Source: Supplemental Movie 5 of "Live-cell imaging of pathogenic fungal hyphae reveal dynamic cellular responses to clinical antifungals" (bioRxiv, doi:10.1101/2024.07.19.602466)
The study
The authors grow hyphae of two fungal pathogens, Aspergillus fumigatus and Candida albicans, in microfluidic chambers, perfuse them with the antifungals caspofungin or AmBisome, and film the living cells.

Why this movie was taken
It is a drug-withdrawal test. C. albicans expressing GFP from the ACT1 promoter had already been perfused with caspofungin at the minimum inhibitory concentration (0.08 µg/ml) at 37 °C, for 7 h according to the legend (the main text says 6 h). The perfusion was then switched to drug-free RPMI-MOPS medium. Top panel: cytosolic GFP fluorescence, shown in red. Bottom panel: matching brightfield (transmitted light) images. Stacks of 7 slices 3 µm apart were taken every 15 min; the fluorescence was projected by standard deviation. The printed clock runs from 11.00 to 15.75 hr (20 frames). The labels "Drug added" and "Fresh RPMI added" are both on screen in the first and last frames. Scale bar 10 µm.

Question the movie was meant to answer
After caspofungin is washed out, how do the cells grow, what shapes do they take, and does their fluorescence change?

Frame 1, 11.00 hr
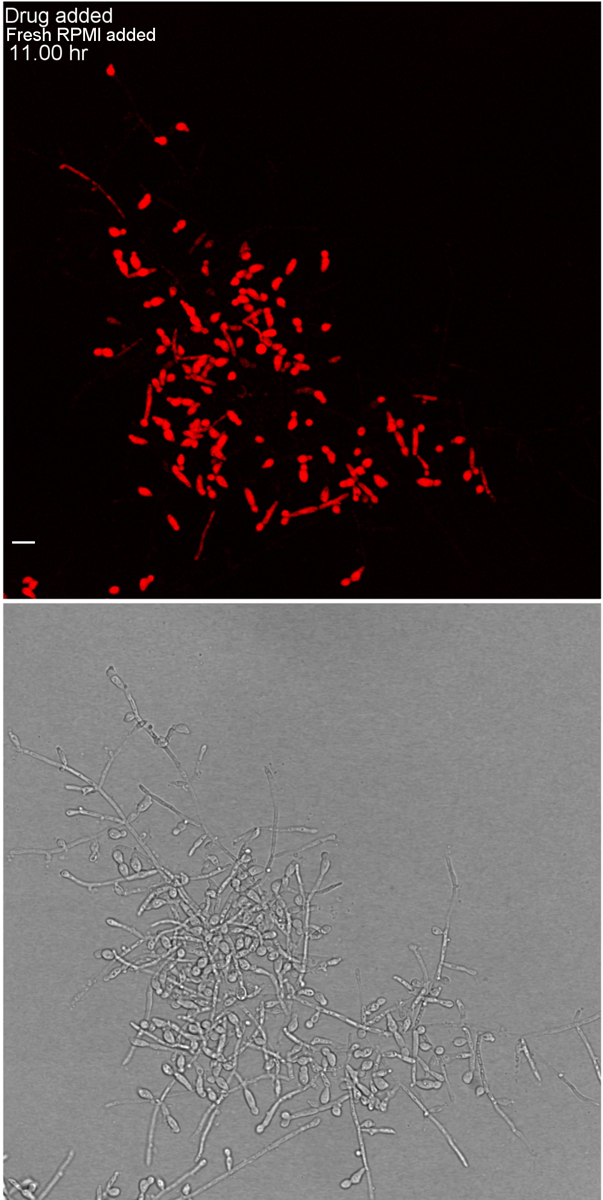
Candida albicans normally grows as hyphae in warm RPMI: tip cells extend by delivering wall-building enzymes to the apex, and septa divide the filament into compartments. Caspofungin inhibits β-1,3-glucan synthase (Fks1), so new wall at tips and bud sites is too weak to hold turgor, and cells swell or burst. Cytosolic GFP from the ACT1 promoter marks compartments that still hold cytoplasm; lysis would let it leak away. Washing the drug out asks whether survivors can resume wall synthesis, and whether they return to polarised hyphal growth.

At this point the colony is a mosaic of survivors and apparently dead cells. Brightfield shows a network of long filaments, yet most of their length carries little or no GFP, so these compartments have probably lysed, leaving wall ghosts. GFP persists mainly in short, plump compartments, many ovoid or paired with a rounded, bud-like outgrowth, and in a few slender filament segments. This mix arose before the present frame. The paper's Movie 2 follows the same colony from an earlier time: its filaments are GFP-filled at 7 hr, rounded outgrowths are plain by about 8 hr, and most filaments lose GFP between about 9 and 11 hr. The plump survivors therefore descend from growth that lost its tight focus at the tip under drug, as expected with weakened glucan synthesis. A few dim compartments may be leaking or simply expressing less GFP. Which cells are still growing cannot be read from this frame.

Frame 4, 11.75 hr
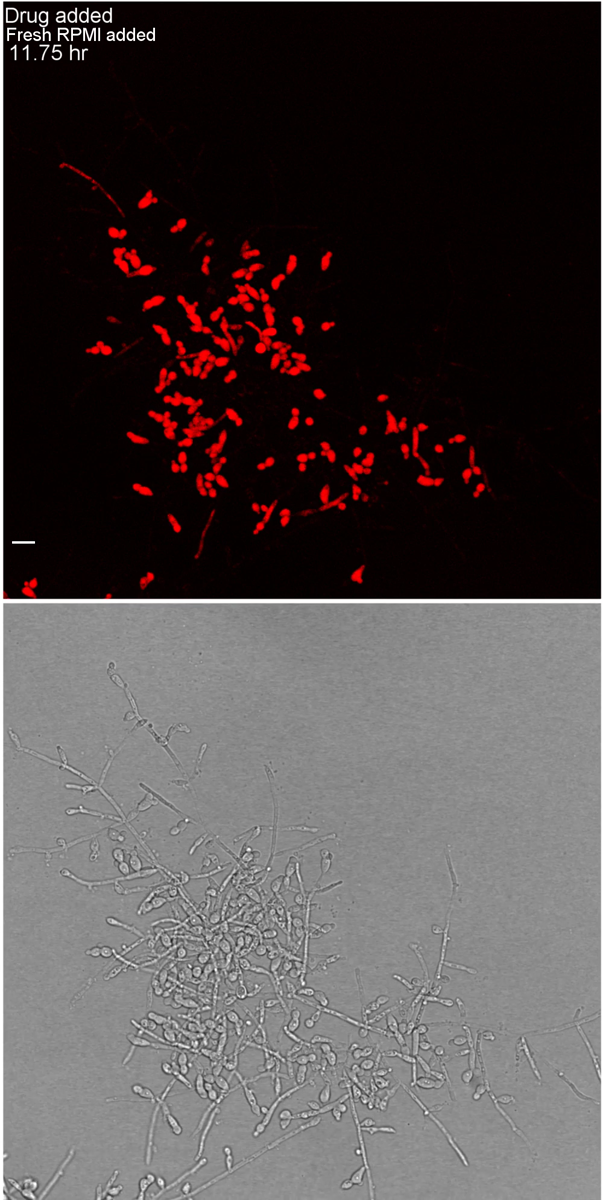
Compartments are still dying after the switch to fresh medium, while many survivors keep growing. In the outlying filament at the colony's upper edge, the three GFP-filled cells go dark one after another within about 30 min, though their wall outlines persist in brightfield. Several elongated compartments in the main colony also lose GFP, and one segment of a long filament fades while its neighbours stay bright. Abrupt, compartment-by-compartment loss points to membrane rupture and leakage, with closed septa probably protecting adjacent cells; bleaching or reduced ACT1 promoter activity should dim cells more uniformly. Walls built under caspofungin may remain weak, or retained drug may still inhibit Fks1; these frames cannot separate the two.

Meanwhile, several plump survivors gain or enlarge small rounded outgrowths, so at least some of this budding is happening after washout. These cells can still choose a growth site, but the new growth is bud-like, with no clear return to hyphal extension yet.

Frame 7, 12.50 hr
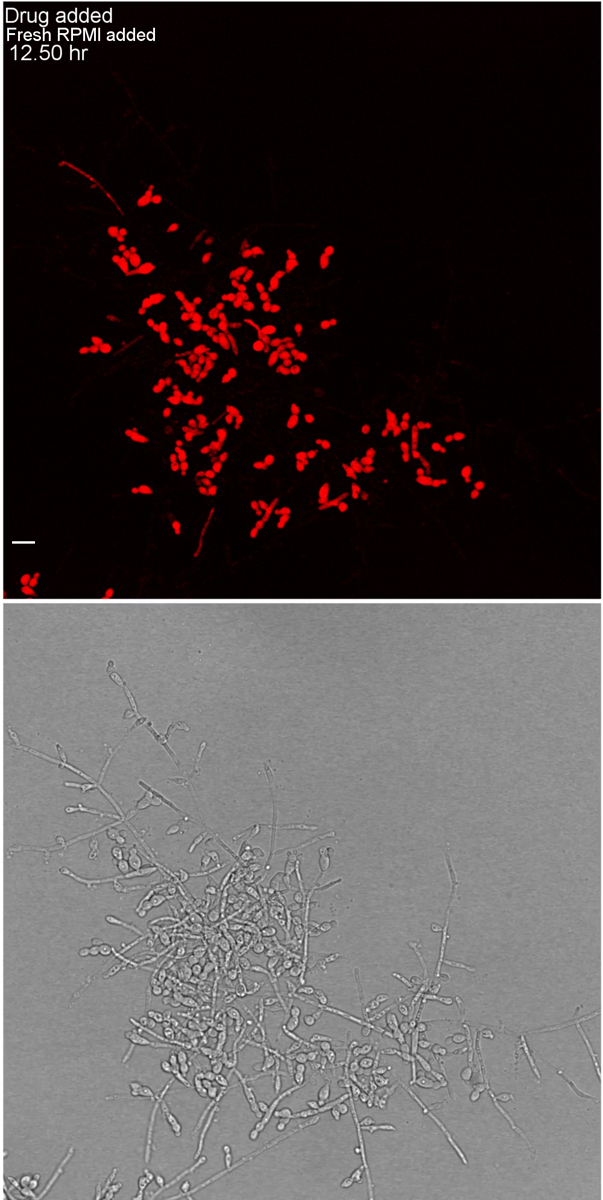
Lysis and budding continue side by side 45 min later, and neighbouring compartments often meet different fates. In several plump pairs one compartment loses its GFP within one or two frames while its partner stays bright: at the colony's lower left, the upper cell dims by 12.00 hr and is dark by 12.25 hr, yet the lower one persists. A closed septum has probably already sealed such partners, so rupture of one does not drain the other. Separation does not guarantee survival, though: in a pair near the lower edge, one part goes dark first and the remainder by 12.50 hr.

Survivors keep adding rounded outgrowths. One surviving filament segment, whose neighbour has gone dark, develops a round, GFP-filled swelling near its end, so even a hypha-shaped compartment is growing in a bud-like way. The slender GFP-positive filaments show no clear elongation. Polarised hyphal growth has therefore not visibly resumed, probably because wall repair is incomplete or drug effects persist.

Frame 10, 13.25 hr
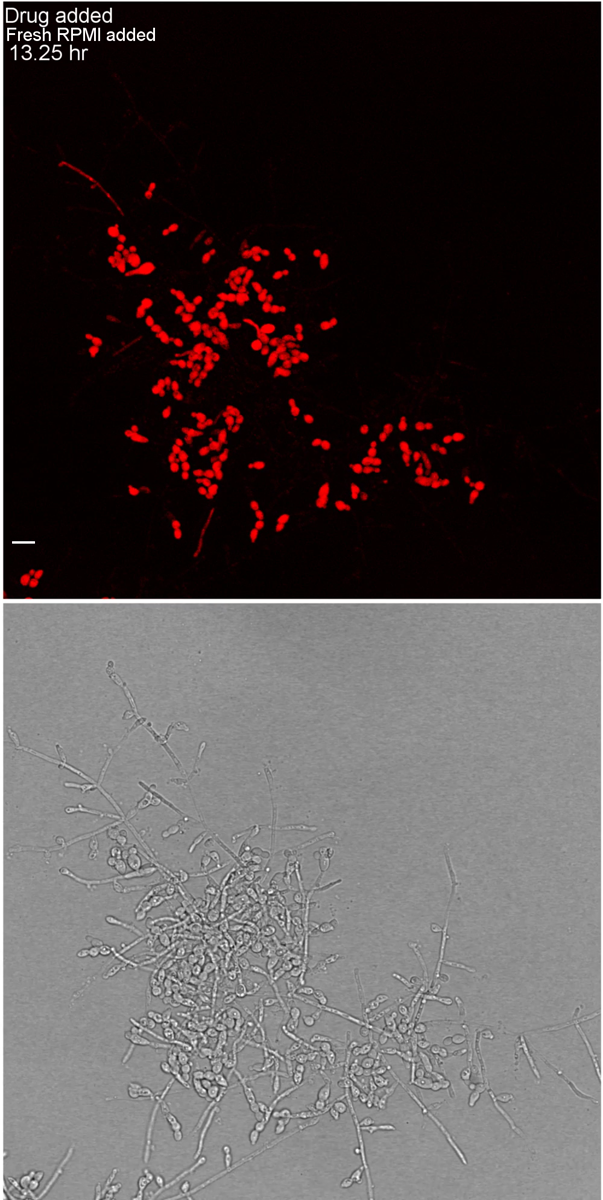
Survivors are becoming more rounded overall because elongated parents lyse while the buds they made live on. Near the colony's lower edge, two elongated compartments lose most of their GFP by 12.75 hr, yet the rounded outgrowths attached to them stay bright. These outgrowths were therefore probably already sealed off by septa, as true buds rather than swellings open to the parent. In the right-hand cluster, another long compartment stays bright until 13.00 hr and is dark by 13.25 hr, again with rounded neighbours intact. Plump cells are not immune, since several also go dark.

Losing a partner does not stop growth: at the colony's upper right, one cell of a pair fades by 12.75 hr, and the survivor has a small bud by 13.00 hr that then enlarges. Buds may fare better because more of their wall was made after washout, when Fks1 activity could be recovering, but compensatory chitin could also protect them. No filament visibly resumes hyphal extension.

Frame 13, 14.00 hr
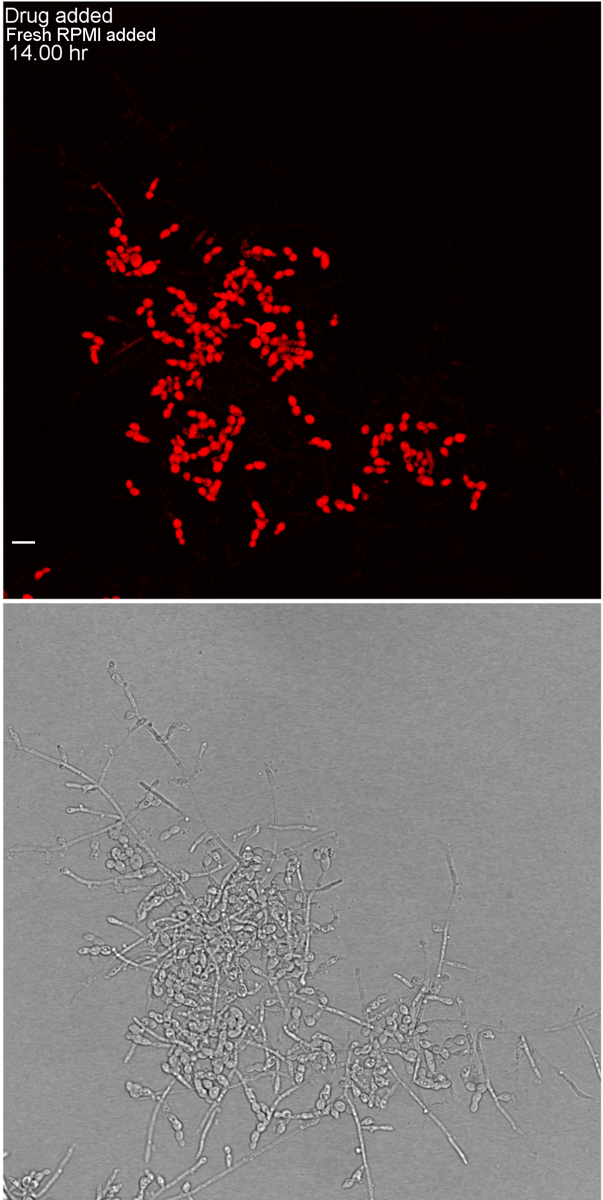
More of the old slender filaments fail in this interval, while budding begins to outpace lysis. The filament below the colony dims by 13.50 hr and is dark by 13.75 hr. In the upper-left filament the outer segment dims at 13.75 hr and is nearly dark at 14.00 hr, but the colony-facing segment and its small side outgrowth keep their GFP. The boundary is sharp, as expected if a closed septum confines the leak. A curved slender compartment in the centre-right also stays bright, so hyphal compartments built before washout remain vulnerable but are not all lost.

Plump cells also die, but their partners keep growing. At the colony's right edge, one cell of a pair is dark by 13.50 hr, while the other grows a small bud by 13.75–14.00 hr. A short chain at the lower edge adds a side bud, making it branched. Until about 13.50 hr gains and losses roughly cancelled, leaving the GFP-filled area within about 5% of its starting value; by 14.00 hr it is about 11% above it.

A few outgrowths are no longer round: one at the left margin and one in the small top-edge chain have become longer and tapered. These are early signs that growth is being steered, without any sustained hypha. Some bright cells show round, GFP-poor interiors, probably vacuoles that exclude cytosolic GFP; whether these reflect stress is unclear.

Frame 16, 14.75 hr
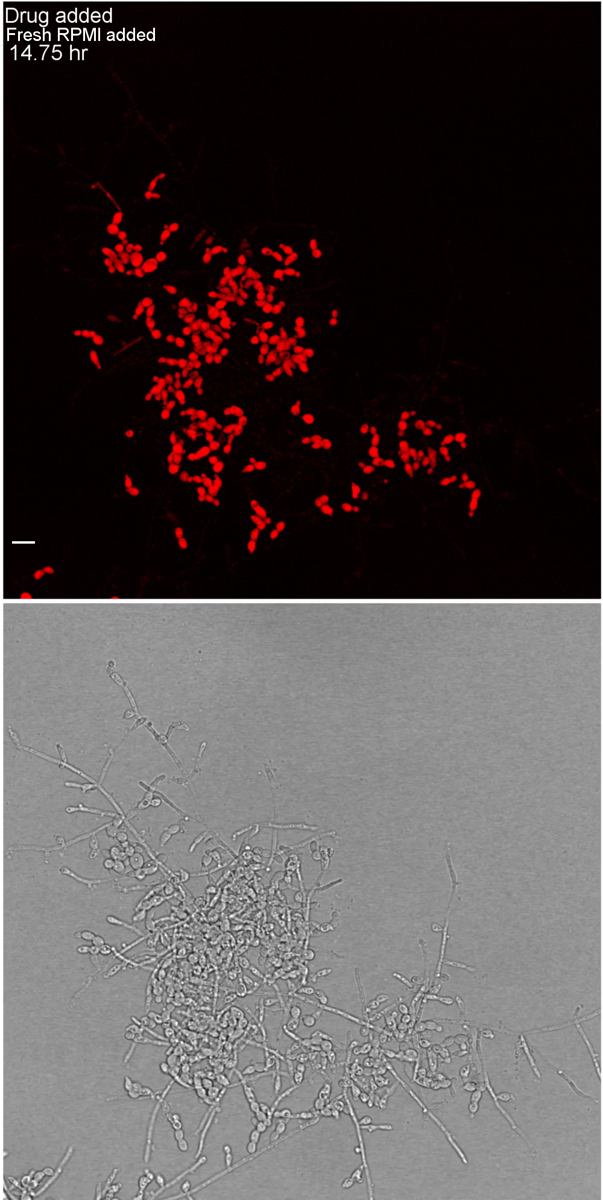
The survivors keep turning over: some compartments leak or collapse abruptly, while others make new buds. In the colony's centre-right, two of the largest swollen cells and a slender curved compartment beside them fail together. Between 14.25 and 14.50 hr both swollen cells shrink suddenly, by roughly a third in projected area, and their outlines contract in brightfield. The slender compartment loses most of its GFP by 14.75 hr, yet the shrunken cells still hold bright GFP then. A stretched wall would recoil like this if turgor fell, and simultaneous change suggests that the three shared cytoplasm or one leak; resealing could explain the GFP that remains. At equal turgor a wider cell carries more wall tension, which may have favoured the failure, but another large cell at the upper left stays full.

At the left margin, a small group collapses to one round cell between 14.25 and 14.50 hr. Elsewhere, single cells left at 14.25 hr by a dying partner, at the upper right and between the two clusters, bear buds by 14.75 hr. Growth now exceeds loss, since the GFP-filled area is about 20% above its 13.25 hr value.

Some buds also elongate. A tapered cell at the left margin and another at the upper right each carry a small knob at the pointed end by 14.75 hr, and the top-edge chain pushes out a finger-like tip and a side bud. Secretion and wall assembly are therefore working with some directional control, although the necks and knobs resemble budding more than a hypha.

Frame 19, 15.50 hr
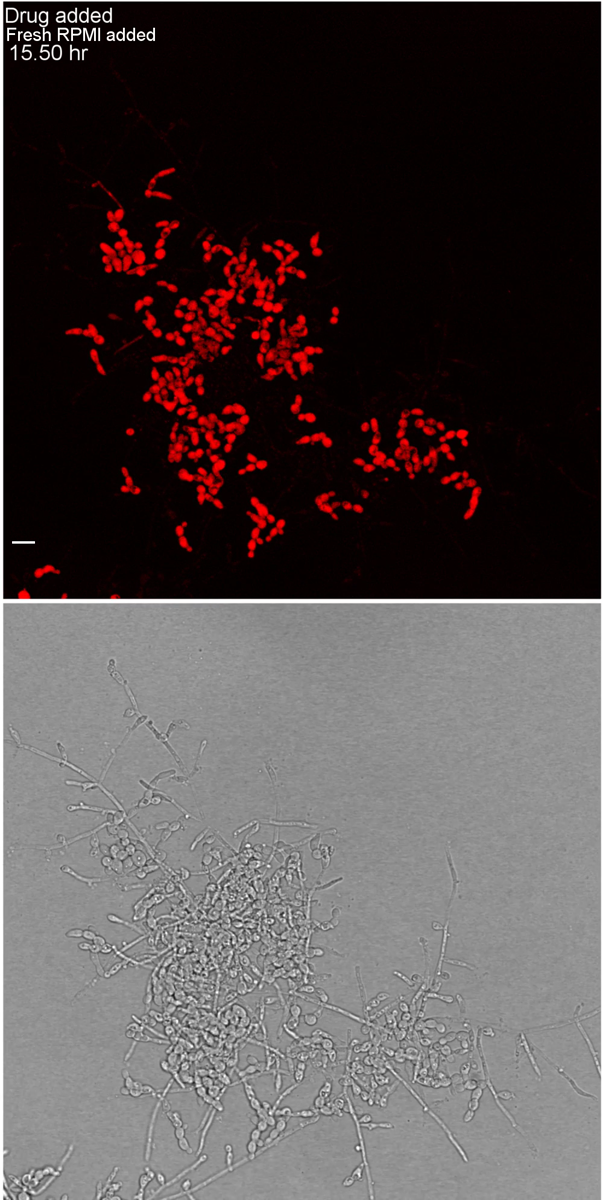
Directional growth, until now limited to a few buds, becomes widespread about 4.5 h into this movie. The number of clearly elongated GFP-filled compartments roughly doubles between 14.75 and 15.50 hr. In the small chain at the colony's top edge, both the tip and the side bud lengthen into slender projections. At the left margin, a tapered cell and its bud grow from about 9 to 14 µm in 45 min while staying near 3 µm wide. Buds at the upper right, and on survivors between the two clusters, also become longer and more tapered. Tapering suggests that vesicle delivery and glucan synthesis are again concentrated at the apex, with wall behind it firm enough to limit sideways swelling. Constrictions where many outgrowths join their parents favour pseudohyphal or elongated budding over true germ tubes, and many survivors remain rounded.

Lysis continues meanwhile. In the upper-left cluster, one large cell looks hollow at 15.00 hr and has lost its rounded profile by 15.25 hr, while its large neighbour survives. Near the lower edge, another cell is dark by 15.25 hr, with bright cells beside it. Recovery is thus uneven, perhaps because new wall is sounder than wall built under drug. In other work, chitin raised by caspofungin falls to normal within 4–5 h of drug removal (PMC2271054), so wall composition may also be changing now. More survivors show GFP-poor interiors, probably enlarging vacuoles, and the remaining signal is slightly weaker.

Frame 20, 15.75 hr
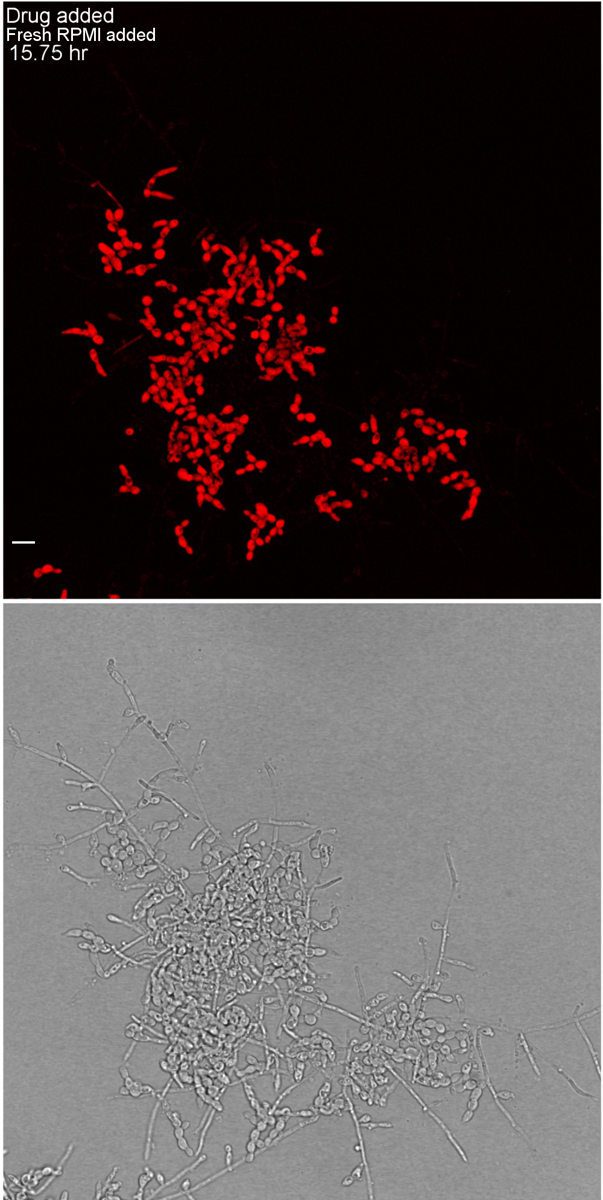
Directional growth continues in many survivors, but as elongated budding chains rather than sustained hyphae. In the top-edge chain, the side outgrowth and its mother cell together now span about 12.5 µm, against 6.5 µm an hour ago, and the outgrowth still narrows where it joins the mother. At the upper right, a tapered bud now carries a small rounded knob beyond a narrow neck, as if the tip has started another bud. These shapes favour pseudohyphal or yeast-like growth over a continuous germ tube. Between the clusters, a tapered outgrowth lengthens further, and one cell of a three-cell group extends a new bud.

Survival is still not secure. In the upper-left cluster, the large neighbour that had outlasted its partner is now dark, while smaller cells beside it stay bright. One member of a plump pair in the main colony also disappears from the GFP signal, as does a cell linking a chain in the right cluster.

By 4.75 h into this movie, the GFP-filled area is about 44% larger than at the start, so growth has outrun lysis without uniform wall repair. Retained GFP shows that the remaining cells are largely intact, but not that they have fully recovered.

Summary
*C. albicans* hyphae extend by building wall at their tips. Caspofungin blocks glucan synthase (Fks1), weakening new wall, and cytosolic GFP marks compartments still holding cytoplasm. At 11.00 hr the colony is largely a scaffold of GFP-poor filaments, probably lysed, bearing plump, often budded survivors; the paper's Movie 2 shows that this mix formed in the same colony under drug. Compartments keep losing GFP abruptly throughout the movie while their wall outlines often persist, which fits rupture and leakage. The outlying filament at the top edge is dark by 11.50–11.75 hr and the filament below the colony by 13.75 hr. The upper-left filament loses only its outer segment; the inner one keeps GFP to the end, so septa probably contain the damage. Meanwhile survivors bud, including cells whose partners have just died. Until about 13.50 hr budding and lysis roughly balance; GFP-filled area then rises to about 44% above its starting value by 15.75 hr. A few buds taper from about 14.00 hr, and from 15.00 hr elongation is widespread, suggesting that growth is refocusing at the apex. Cells are still being lost in the last frame.

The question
The movie answers this largely. Survivors grow after washout, mainly by budding into rounded chains and clusters (compare 11.00, 12.50 and 14.00 hr). Many later buds elongate (14.00–15.75 hr) at roughly 6 µm per hour in two measured examples, with constrictions that resemble pseudohyphal or elongated yeast growth; no sustained hypha appears. Fluorescence changes mainly cell by cell: dying compartments go dark, while survivors stay bright and new buds fill with GFP. Signal per surviving cell does not visibly rise; it falls slightly, with the near-saturated share of GFP-filled area going from about 23% to 9%. Larger vacuoles, dilution by growth, crowding or bleaching could each contribute, and saturation and the standard-deviation projection prevent a true measure. There is no independent continuous-drug control here: Movie 2's caspofungin panel is this same recording, labelled only "Drug added" through 15.75 hr. The changes therefore cannot be firmly credited to drug removal, and the movie ends before later hyphal recovery could be judged.

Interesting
1. Buds often outlive the elongated parents they are attached to (12.75–13.25 hr). Newer wall may be sounder, or chitin may protect it. In other work, yeast cells with very high chitin after caspofungin made normal-chitin buds only once the drug was removed (PMC8729787). The pattern is visible but uncounted, so confidence is moderate. Test: lineage tracking with pulse-labelled wall, chitin staining and survival scored by wall age.

2. Lysis continues for more than four hours in fresh medium, and two swollen cells shrink suddenly yet keep GFP (14.25–14.75 hr), as if turgor fell and the membrane resealed. Either walls made under drug stay fragile or retained caspofungin keeps inhibiting Fks1. Confidence is high for continued GFP loss and low for its cause. Test: fluorescent caspofungin, osmotic support, a membrane-integrity dye and a drug-resistant *FKS1* strain, with an untreated imaging control for phototoxicity.

3. Rounded budding precedes elongation by about three hours, in warm RPMI that normally favours hyphae. Wall-stress signalling might delay polarity, or cells may have switched to a yeast-like programme; chitin raised by caspofungin also takes 4–5 h to fall after drug removal (PMC2271054). Confidence is moderate for the sequence and low for the mechanism. Test: longer filming beside a colony kept in drug, with Spitzenkörper, septin and *HWP1* reporters, and mutants of the Mkc1 cell-integrity pathway.

